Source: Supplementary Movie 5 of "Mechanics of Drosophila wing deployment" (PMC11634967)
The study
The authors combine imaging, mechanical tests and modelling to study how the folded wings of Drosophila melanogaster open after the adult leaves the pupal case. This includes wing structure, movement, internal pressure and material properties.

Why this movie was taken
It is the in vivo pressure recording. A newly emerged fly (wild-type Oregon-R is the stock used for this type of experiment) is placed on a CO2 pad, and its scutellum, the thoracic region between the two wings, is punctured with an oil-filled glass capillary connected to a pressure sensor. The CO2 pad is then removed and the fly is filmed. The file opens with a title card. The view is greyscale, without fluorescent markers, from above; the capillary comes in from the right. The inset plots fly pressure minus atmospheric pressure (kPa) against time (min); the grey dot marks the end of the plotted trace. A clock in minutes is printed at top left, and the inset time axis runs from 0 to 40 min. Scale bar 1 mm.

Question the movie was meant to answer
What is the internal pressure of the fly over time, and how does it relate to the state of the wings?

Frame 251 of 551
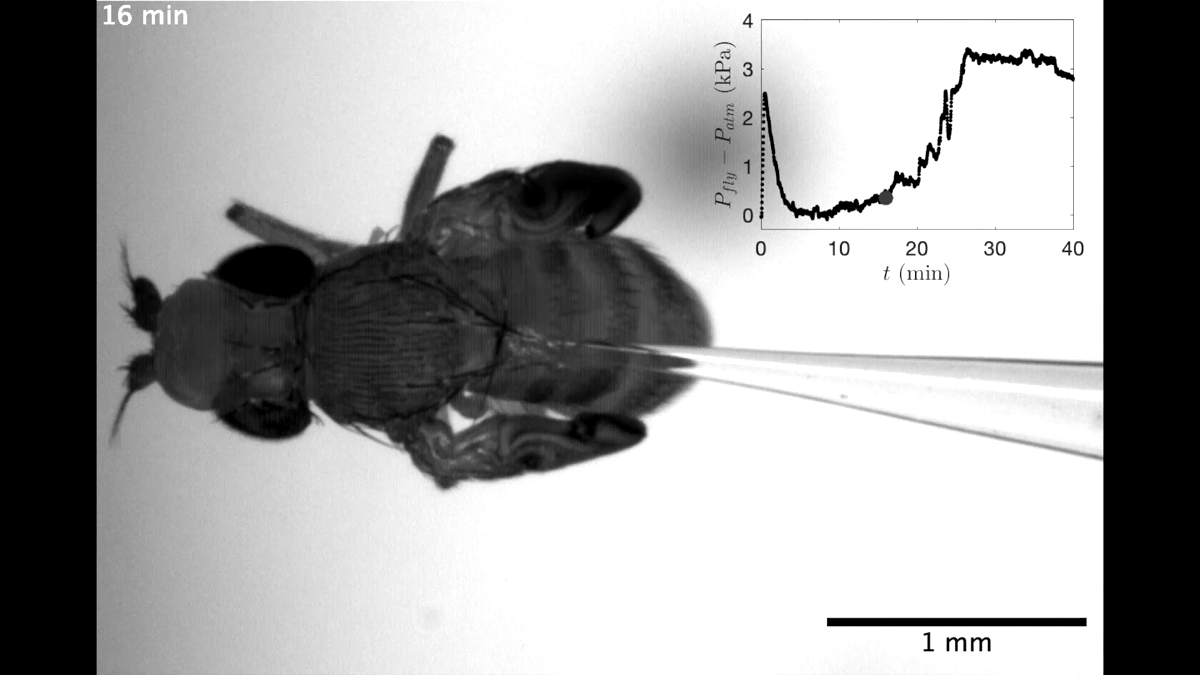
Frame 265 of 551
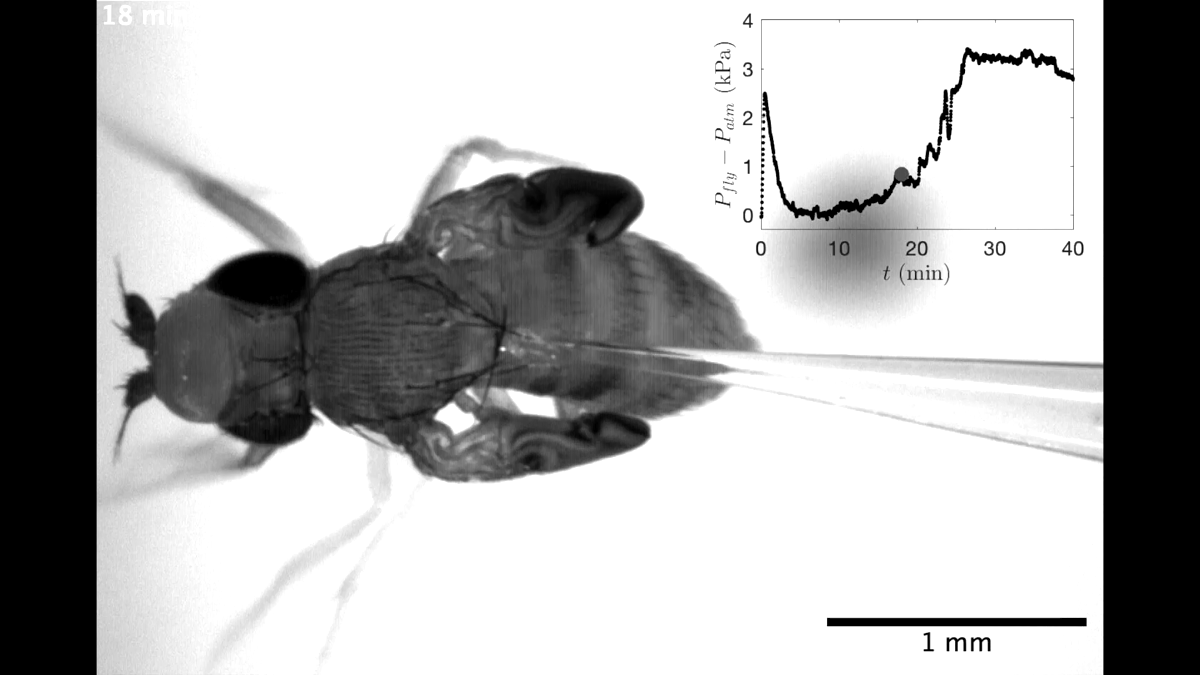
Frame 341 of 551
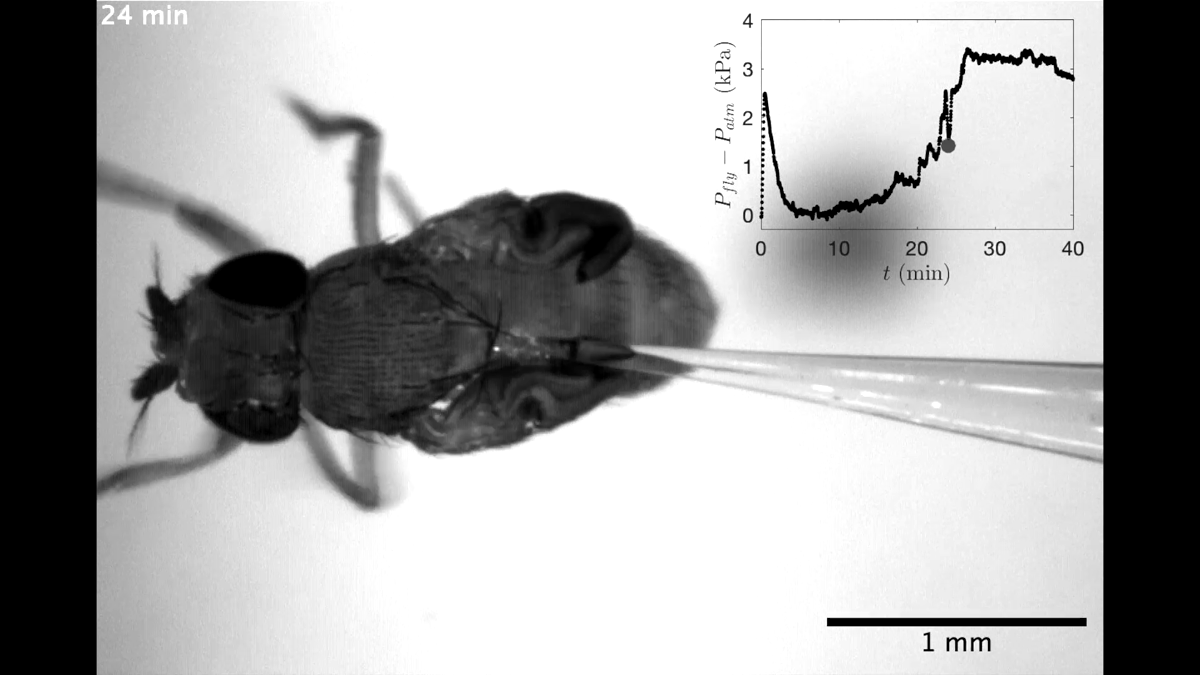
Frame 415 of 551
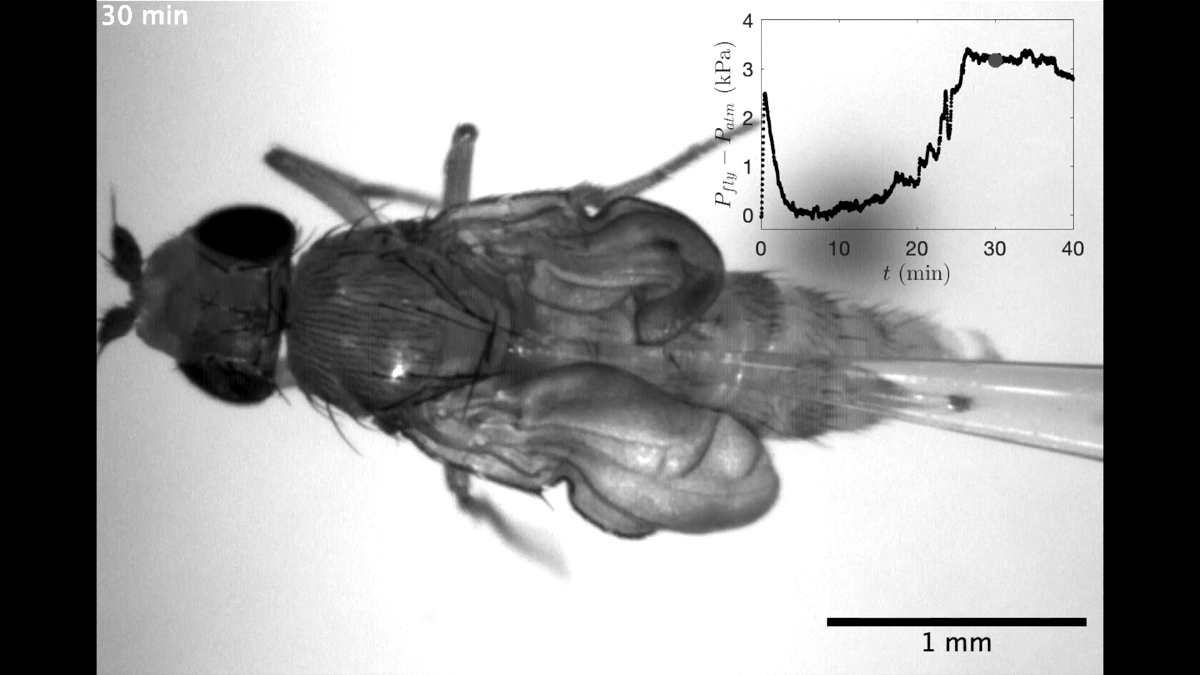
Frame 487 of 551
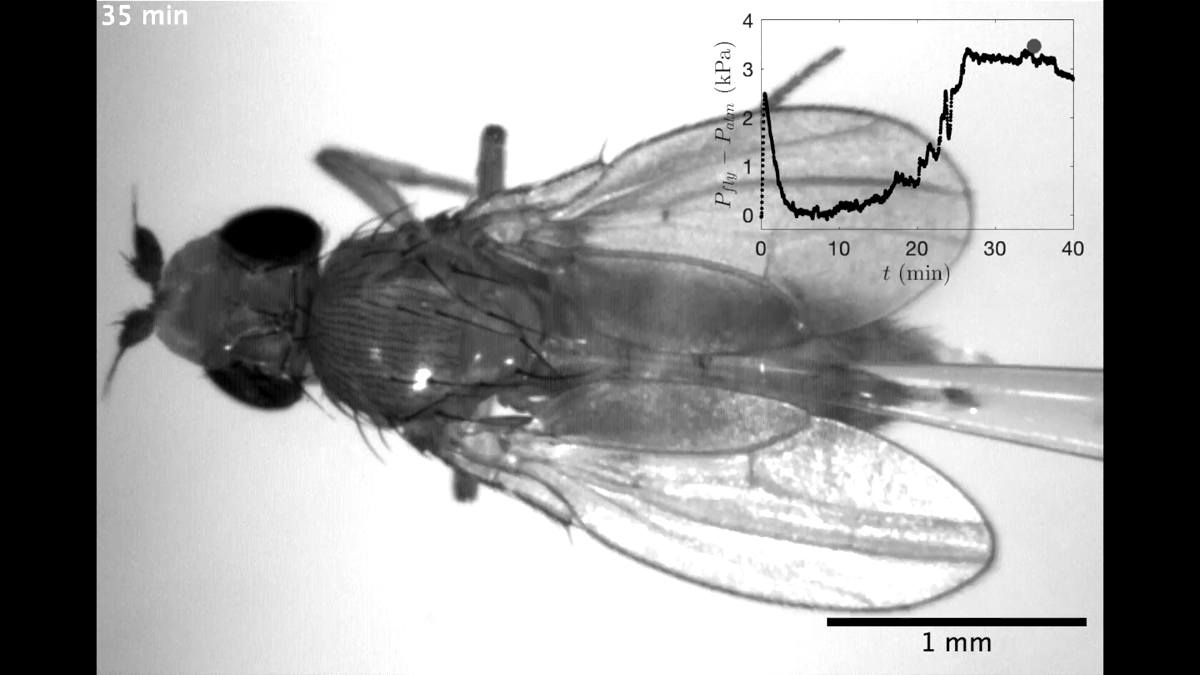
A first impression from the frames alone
Wings stay pleated at 2–3 kPa for several minutes, then open within about four minutes on the plateau. At 25–27 min the marker reads about 2.1–2.9 kPa and both pads keep their pleats. At 28 min, near 3.3 kPa, they begin to enlarge, and by 32 min both are broad blades. The order is seen. It is inferred that a small last increment, accumulated loading time, or softening of the cuticle sets the moment. Because the marker runs behind the plotted trace, opening may start up to about two minutes after the plateau is reached, which would favour a delay or softening over a pure pressure threshold.

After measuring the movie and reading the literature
Wings open mostly after pressure stops rising
In this one newly emerged fly both wings stayed folded for about three minutes at 2–3 kPa and then opened over about four minutes while pressure was steady near 3.2 kPa; what triggers opening is untested, and the paper already plots pressure against wing stretch for four flies.

The cause of wing opening cannot be decided here: no imposed steps in living flies, no stiffness over time and no synchronised video exist in this material. What is seen comes from one fly.

A newly emerged fly opens its wings by raising the pressure of its blood. The first reader noticed that the wings stayed pleated at 2–3 kPa for some minutes, then opened quickly on the plateau, and proposed that a last increment, loading time or softening decides the moment.

The order of events is real, in both wings. The pads keep their folds in the pictures at 25, 26 and 27 min, when the marker reads 2.16, 2.53 and 2.89 kPa. They begin to lengthen at 28 min, are clearly larger at 29 min, and are both blades by 32 min, with pressure at 3.2–3.4 kPa. Some of the change at 28 min is the body straightening, because the thorax also looks about 10% longer.

The timing is weaker than it looks. The film contains one new picture per minute, repeated 12 or 13 times. The marker fits the plotted line best about 1.3 min behind. If the marker is right, opening begins as the plateau is reached. If the clock and line are right, it begins about 0.5–2 min later. A delay is therefore not shown.

The paper already contains the wider comparison. Its text says wings deploy at constant pressure, and Supplementary Fig. 13 plots pressure and vein stretch in four flies. Only one of four (a) stays flat until after the plateau is reached. One (b) makes nearly half its rise earlier, one (c, apparently this fly) starts before the plateau, and one (d) opens near 1.1 kPa, below an earlier peak. Among these four flies, the spread argues against one shared absolute threshold. Panel c disagrees with the pleated pads in the movie and coincides with a body roll, so these curves need care.

The paper's account, a nonlinear structure opening near an operating pressure with a viscous response of 1–5 min, covers most of this. Softening remains possible: two of four curves fit it, and ether-treated flies needed 10–16 kPa. But dead tissue may be abnormally stiff. Hormonal control of extensibility was studied in blowflies, judging from a cited title I did not open. Main Figs. 2–5 were not viewed.

Conclusion: observation confirmed, cause undecided, main result already in the source. A useful next step is to align raw pressure with the original video and remeasure the four flies.

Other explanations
1. One fixed absolute pressure threshold near 3 kPa for all flies: about 5%. Against: in Supplementary Fig. 13 the steep stretch rise occurs at about 2.5, 3.4 and 1.1 kPa in panels a, b and d. A threshold that differs between flies is not excluded and overlaps with the best explanation.

2. Softening by a developmental or hormonal signal sets the moment: about 20%. For: lag of about 3 min in panel a; panel d opens about 4 min after its first pressure jump and below its earlier peak; living flies open at about 1–3.5 kPa while ether-treated ones need 10–16 kPa. Against: panel b gains from about 1.0 to 1.2 of a final 1.45 while pressure is still rising, and panel c starts before the plateau; no stiffness was followed in living flies; dead flies may be abnormally stiff, and each pressure was watched for as little as 2 min.

3. Stretch rising continuously with pressure: about 10%. For: panels b and c, as above. Against: panels a and d; and in this movie the pads look pleated while panel c already reports stretch. Those curves may carry projection error (panel b also dips by about 0.08).

4. Display or synchronisation effect: about 50% for this movie's delay (a separate question from cause). If the marker is right, the 27 min picture was at 2.89 kPa, before the plateau, and the 28 min one on it: no resolvable delay. If clock and trace are right, opening starts about 0.5–2 min after the plateau is reached.

5. Apparent start is posture or projection: partly true at 28 min, cannot explain 29–32 min.

6. Hydraulic filling delay: about 5%; the authors estimate milliseconds for viscous filling. Local fold release could explain why the two wings differ by about a minute; untested.

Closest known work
PMC11634967 (opened; source paper, nearest known): same experiment; reports deployment on a pressure plateau, with stretch curves for four flies. What is left over is only the lag and its cause, undiscussed in the passages read and undecided here.

PMC2942807 (opened, passages): bursicon and its receptor are needed for wing expansion and tanning in Drosophila; no pressure or timing against pressure in the passages read.

PMC2566319 (opened, passages): genes regulated by bursicon; no extensibility measurement in the passages found.

PMC10113369 (abstract opening only, from search): hydraulic wing expansion in cicadas; no pressure threshold seen there.

Reynolds 1976, on hormonal control of cuticle extensibility in newly emerged blowflies, is cited by the source but was not opened. By its title it is the nearest precedent for softening.

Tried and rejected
Smooth frame-by-frame timing: rejected, one new picture per minute.
Marker equals trace: rejected, best lag about 1.3 min.
Silhouette as wing area: only a crude check, because of roll, abdomen, legs and transparency.
Using movies 1, 6 and 13 to test delay: no pressure record, and movie 6 is aligned on deployment onset. They show pad to blade in roughly 40–90 s by eye, faster than the 2–4 min here.
Movie 10 as control: deployment at an imposed 15 kPa in a sacrificed fly is far slower and curls; not comparable.
An earlier wording, that 3 of 4 published flies lag, was narrowed to 1 of 4 clean cases after weighing the early rise in panel b and the first pressure jump, not a plateau, in panel d.

